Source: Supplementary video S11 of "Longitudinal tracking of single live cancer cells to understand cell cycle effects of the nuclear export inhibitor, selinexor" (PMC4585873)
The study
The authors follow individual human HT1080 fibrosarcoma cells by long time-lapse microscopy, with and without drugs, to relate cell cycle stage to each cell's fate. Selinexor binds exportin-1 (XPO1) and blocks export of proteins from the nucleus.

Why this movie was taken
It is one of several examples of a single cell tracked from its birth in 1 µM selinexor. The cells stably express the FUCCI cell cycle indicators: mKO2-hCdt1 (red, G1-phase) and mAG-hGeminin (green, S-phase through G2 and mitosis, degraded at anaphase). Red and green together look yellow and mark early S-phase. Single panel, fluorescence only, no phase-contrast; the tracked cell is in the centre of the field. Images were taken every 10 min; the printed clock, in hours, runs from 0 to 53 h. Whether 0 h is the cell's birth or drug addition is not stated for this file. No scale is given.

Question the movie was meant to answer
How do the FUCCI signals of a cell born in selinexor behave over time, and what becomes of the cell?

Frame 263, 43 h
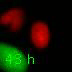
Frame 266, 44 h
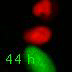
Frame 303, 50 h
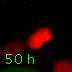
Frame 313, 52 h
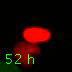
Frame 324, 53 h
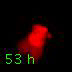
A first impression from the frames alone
Nucleus collapses and breaks up straight from a Cdt1-positive, Geminin-negative state. Seen: a smooth, bright nucleus at 52 h is lobed at 53 h with a small Cdt1-positive piece apparently detached, and no Geminin appears in it. Notes 18-19 time the shrinkage to about 30 min. Earlier compactions at 42 and 50 h re-expanded, so this one differs in kind. Inference: apoptosis directly from prolonged G1, without an attempted S phase or mitosis. Why Cdt1 is retained during collapse, rather than leaking into a diffuse haze, is unexplained; the nuclear envelope may stay partly intact, or the reporter may stay bound.

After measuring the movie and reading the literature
Cancer cell dies straight from G1, as published
In this one movie the red (G1-marked) nucleus really does shrink and break into lobes with no sign of the S-phase marker, but the paper already shows it as its example of death in G1, and the tracking probably jumps to a neighbouring cell at about 22 hours, so the dying cell may not be the one followed from birth.

A cell that dies without starting S phase should have a nucleus that is red to the end. The one cell in this movie does; whether it died by apoptosis is not tested here, because the movie has no death marker or phase-contrast.

From frame 315 the smooth nucleus shrinks from 351 to 188 px by frame 318, rounds, and is lobed in all four last frames, solidity 0.84-0.87. Green stays at 9 of 255 or less, compression residue; the same measure reads 64-81 in the yellow cell of S12. A dim neighbour lies below, but the lobes are on the other side.

Red-only death repeats in 1 of 5 other movies opened. In S15 the nucleus shows no green before the cell rounds and turns phase-bright, but glare then hides the nucleus. Lobed collapse from red repeats in none of the five: S12 lobes from yellow and S13 breaks up green, while S14 and S17 show none in sampled frames.

None of this is new. S11 is the paper's example of death in G1, with a lobed 'death' frame in Fig. 4c, and 81% of deaths among cells born in drug are scored as G1. Fig. S4 shows red cells with cytochrome c loss and cleaved PARP1, though red is a minority of such cells at 16 and 24 h.

The first reader asked why Cdt1 is retained. On the testable sides there is no haze for about an hour in S11, whereas S12 shows it within 10-40 min. That is one cell against one, with clipped display. Envelope leakage in apoptosis is known to vary, so the cause is untested.

A caution weakens 'prolonged G1'. At frames 132-133 the centred nucleus slides out and a dimmer neighbour becomes the centre. Integrated red at the centre falls by a log change of 0.95; the largest fall in 142 clean frame pairs is 0.35. Matching by brightness favours a swap (0.10 and 0.14 against 0.96 and 1.19), and Fig. 4c drops in red at the same time. Against it, the new centre doubles in brightness by frame 140, and the area step is large by half-maximum (357 to 223 px) but small at a fixed threshold (398 to 358). I put the swap at 88%; the uncropped field would settle it. If so, the dying cell was followed as red for about 31 h, not 53 h, still long against a normal 4-6 h G1. The paper's population counts do not rest on this one cell.

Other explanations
1. Lobes belong to an overlapping neighbour, about 4%. A dim red neighbour lies below, but lobes form on the opposite side and are near-saturated.
2. Reversible compaction, rotation or focus, about 3%. Earlier compact bright phases stayed smooth; but some isolated frames also lose solidity, and re-expansion after the last frame cannot be excluded.
3. Mitosis or mitotic catastrophe, about 1%. No Geminin after about 1.3 h except brief overlaps with green neighbours.
4. Non-apoptotic death, about 8%. Early loss of red expected; none on the testable sides. No marker.
5. No identity swap at 22 h, about 12%. It needs integrated red to fall 60 to 23 while the neighbour rises 20 to 66 in 10 min (log changes 0.96 and 1.19, against 0.10 and 0.14 for a swap). Among 142 clean frame pairs the largest drop was 0.35. Against the swap: the centred nucleus regains 46.6 by frame 140; and fixed-threshold area changes only from 398 to 352-358 px, though half-maximum area changes from 357 to 223.

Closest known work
Nearest: PMC4585873 (opened, the source): the same cell and the same conclusion. Left as new: only the reporter staying confined during collapse (one cell), and the probable identity swap, which is data quality and not biology.
PMC5503625 (opened, passages): same group and line; cells forming DNA damage in G1 under selinexor more often die or arrest. Does not address nuclear collapse in the passages read.
PMC7184752 (opened, passages; review): condensation, fragmentation and variable envelope leakiness in apoptosis; envelope structure largely kept by electron microscopy. Covers reporter retention in general.
PMC9123221 (opened, passages): direct G1 death in primary ALL cells under vincristine, lacking features of intrinsic apoptosis; other drug and cells. Shows G1 death need not be classical apoptosis.
PMC11039474, PMC4941336, PMC11809811: search openings only.

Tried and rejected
Duplicate frames: none. Area alone as a collapse marker: rejected. Integrated red across collapse: rejected for clipping and merging. Piece counting above 200: rejected. S12 upper-half red halo: neighbour-contaminated, replaced by 12 sectors. Area step as swap evidence: weakened, since it depends on the threshold. Colour in S15 after rounding: unusable, white-clipped and masks fall on neighbours. Second swap at frame 121: not supported.

